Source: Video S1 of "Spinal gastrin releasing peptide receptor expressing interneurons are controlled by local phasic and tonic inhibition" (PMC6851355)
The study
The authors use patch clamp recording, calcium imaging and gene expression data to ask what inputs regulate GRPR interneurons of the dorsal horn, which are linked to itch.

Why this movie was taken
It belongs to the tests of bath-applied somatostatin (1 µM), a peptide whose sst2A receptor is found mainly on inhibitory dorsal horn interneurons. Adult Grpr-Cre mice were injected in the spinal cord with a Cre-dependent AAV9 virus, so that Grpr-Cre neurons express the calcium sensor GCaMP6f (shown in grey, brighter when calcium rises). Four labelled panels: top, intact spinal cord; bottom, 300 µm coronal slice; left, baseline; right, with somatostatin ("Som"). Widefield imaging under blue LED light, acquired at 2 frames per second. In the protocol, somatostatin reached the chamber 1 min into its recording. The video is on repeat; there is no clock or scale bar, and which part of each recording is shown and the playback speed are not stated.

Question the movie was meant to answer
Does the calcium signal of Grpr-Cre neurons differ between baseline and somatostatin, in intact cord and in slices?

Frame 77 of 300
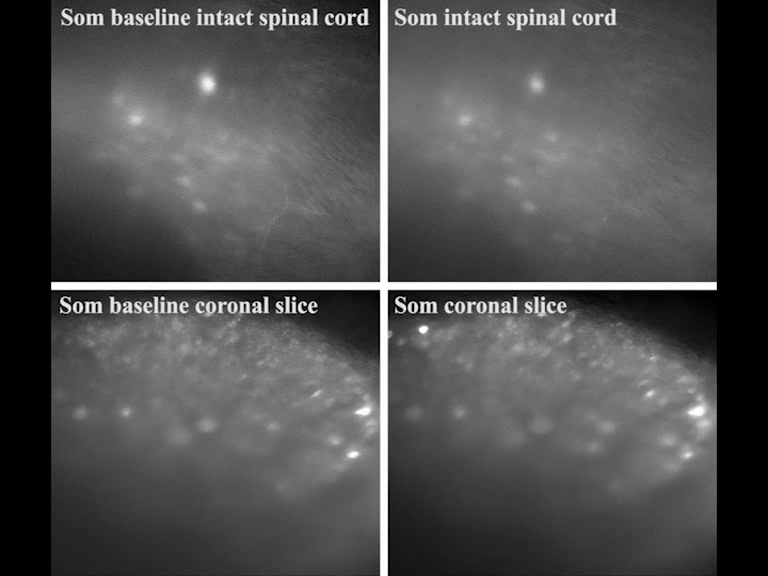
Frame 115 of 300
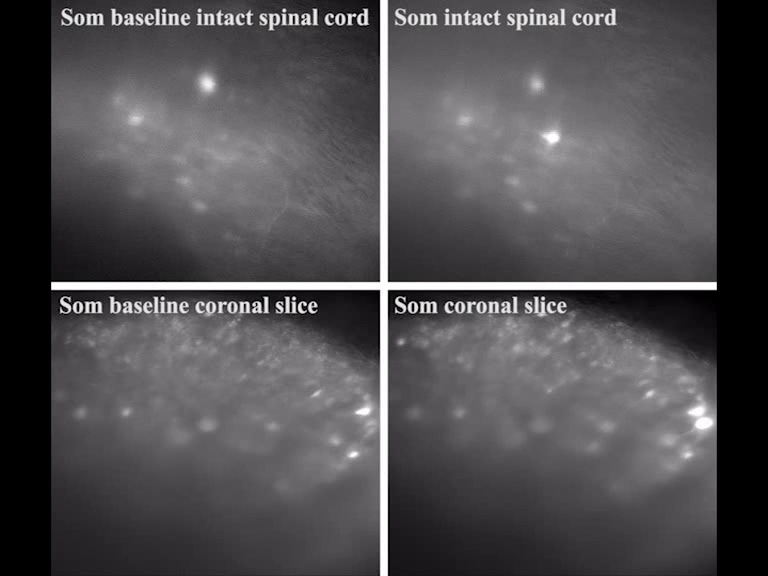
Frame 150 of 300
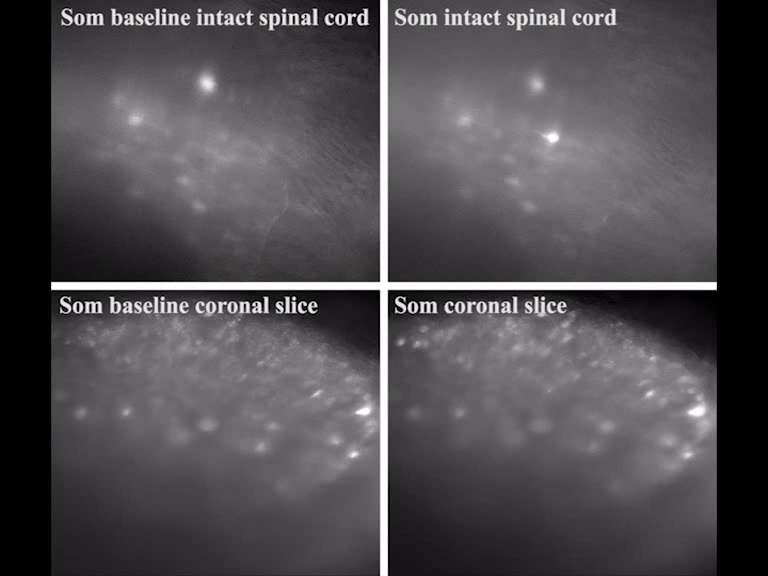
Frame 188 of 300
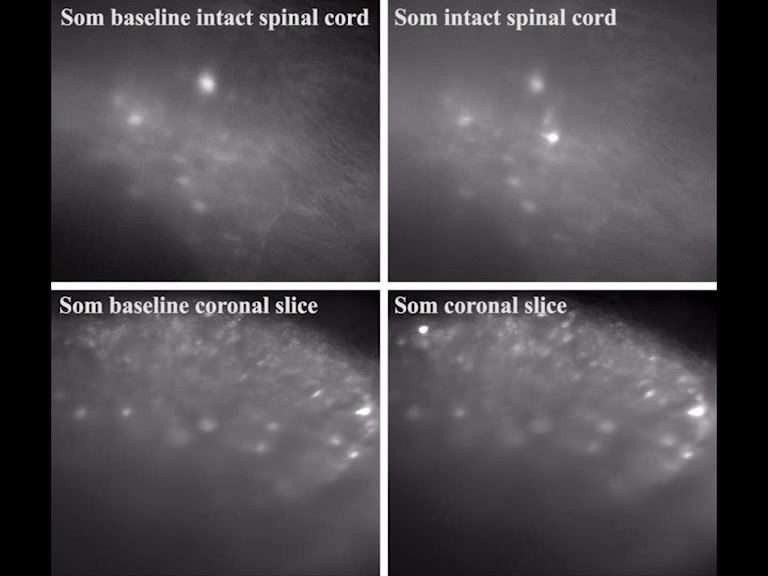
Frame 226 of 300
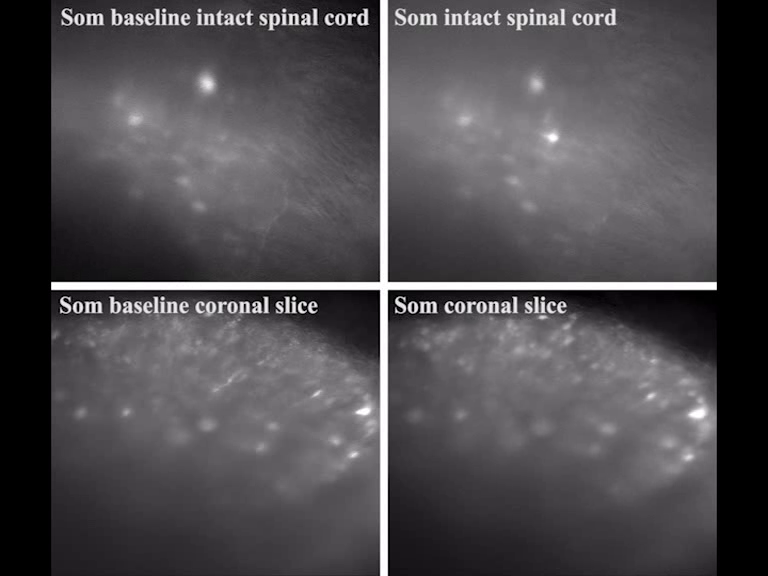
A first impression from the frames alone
One cord neuron ramps, switches to a very high calcium state and does not return to rest. The frames show a faint soma that re-emerges near frame 77, is clearly brighter at 112, outshines its neighbours by 115 and is still bright at 300, with only a slow decline. The same soma stays faint at baseline. GCaMP6f normally decays within seconds, so if the clip is not greatly speeded up, a plateau this long needs continued calcium entry or failed clearance. A gradual ramp followed by a sudden jump would fit a regenerative plateau or tonic firing after loss of inhibition (inference). The alternative, lasting depolarisation of an unhealthy cell, is not excluded because no recovery is seen.

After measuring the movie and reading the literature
Plotted spinal neuron stays bright for minutes
One spinal cord neuron lights up during a somatostatin clip and stays partly lit to its end, but the paper already plots this cell, a saturated display hides its real decline, and one neuron in a slice without the drug does much the same.

What cannot be tested comes first: there is no spike recording, blocker, washout, death dye or vehicle-only time control, so cause and mechanism are open.

What is seen is one neuron. In the intact cord under somatostatin it brightens slowly, jumps, and does not return to rest before the clip ends. Under one rule applied to every panel, 1 of 46 bright spots there steps up and stays up for at least 100 frames; so does 1 of 56 in the no-drug baseline slice, against 0 of 64 in the intact baseline, 0 of 52 in the somatostatin slice and 0 of 273 in Video S2. The ramp goes from 8 to 18 grey levels between frames 50 and 80 and the jump reaches 99, while four neighbours rise only 0.9-1.5 and the image moves by at most 0.1 pixel.

The display misleads. Up to 67 soma pixels are at or near saturation. Unclipped light beside the soma falls to 53-55% of its peak by frame 165 and 38-42% at the end; still farther out it falls more, but there the signal is too small to trust. The neuron therefore loses about half its signal quickly and then holds a plateau.

The paper supplies the missing clock. Fig 5b trace 1 is this neuron, with the same ramp, jump, knee and plateau. If the trace spans the clip, a frame is about 1.17 s, the jump takes about 7 s and the elevation lasts about 3.6 minutes, ending near 19% dF/F against a peak near 43%, read by eye.

Continued calcium load is a fair inference, since GCaMP6f decays in seconds (established knowledge). Prolonged firing or depolarisation is the simplest reading: the signal falls by half, and the adjacent cell, which switches on about a minute later, falls to 18% of its step. The nearest known result is that GRPR neurons stay depolarised and active for minutes after bursting input stops (PMC6616317). A failing cell is a serious rival, and an L-type plateau is possible but not singled out.

The link to somatostatin is weak for this cell. The no-drug slice cell keeps 62% of its step at the end. Slices are more spontaneously active than intact cord, and the matched intact baseline shows no steps, so the link is weakened, not removed. The paper's group count, 25 of 74, concerns activation, not persistence.

The paper marks and plots the neuron; only its failure to return to rest goes undiscussed, and recovery may lie outside the clip. Real, already plotted, low interest.

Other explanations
Mechanisms, exclusive of the best reading. 1. Failing, calcium-overloaded cell, about 30%. For: no recovery seen; calcium-loaded GCaMP-filled neurons occur in acutely cut brain slices (PMC11232372). Against: partial fall of the signal, which is weak evidence since no death dye was used. 2. Other (store release, indicator or slow clearance effects), about 10%; untested. Drift, focus or display as the whole cause is below 1%: shifts at most 0.1 px, neighbours steady.
Sub-case of the best reading: L-type plateau potential, about 10-15%. For: such plateaus give persistent firing blocked by nifedipine in turtle dorsal horn (PMC3872311). Against: the ramp and 7 s rise do not single it out.
Separate question of cause: event unrelated to somatostatin, about 35%. For: the no-drug slice cell with 62% of its step left at the end. Against: 0 of 64 spots step in the matched intact baseline panel; slices are more spontaneously active than intact cord (35.0% against 5.5%).

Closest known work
PMC6851355 (opened, source): the same cell, plotted; only the missing return to rest is undiscussed. PMC6616317 (opened, passages) is the nearest other paper: GRPR neurons depolarise progressively, and depolarisation and activity outlast stimulation by minutes; it differs in using electrophysiology and GRP-neuron stimulation, not somatostatin or calcium imaging of this state. PMC3872311 (opened, passages): L-type plateaus and persistent firing in turtle dorsal horn neurons; different species and stimulus. PMC11232372 (opened, passages): calcium-overloaded neurons in acute neonatal brain slices; different tissue and age. What is left as new: nothing in the observation; only an untested mechanism for one cell.

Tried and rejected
Drift, focus and shared illumination as the cause: rejected. 'Very high' and 'only a slow decline': overstated because of 8-bit clipping. Persistence unique to the drug: not upheld, 1 drug and 1 no-drug cell. Persistence as a general drug response: not upheld, 0 of 9 stepping spots in the somatostatin slice. Several of those steps occur at frames 208-215, next to an abrupt shift near frame 219 in that panel, so they may be artefact; others (frames 79-82) last 92-97 frames, just under the cut-off, and may be process or duplicate spots. The first, difference-of-Gaussians measure gave end fraction 0.99 for the target and is distorted by clipping. Early small step of the paper's trace 2 as a separate response: in the movie the step there is 9.9 grey levels against 6.1-9.8 at similar distances around cell 1, so scattered light explains most or all of it. Playback speed of Video S2 and of the slice panels was not calibrated.

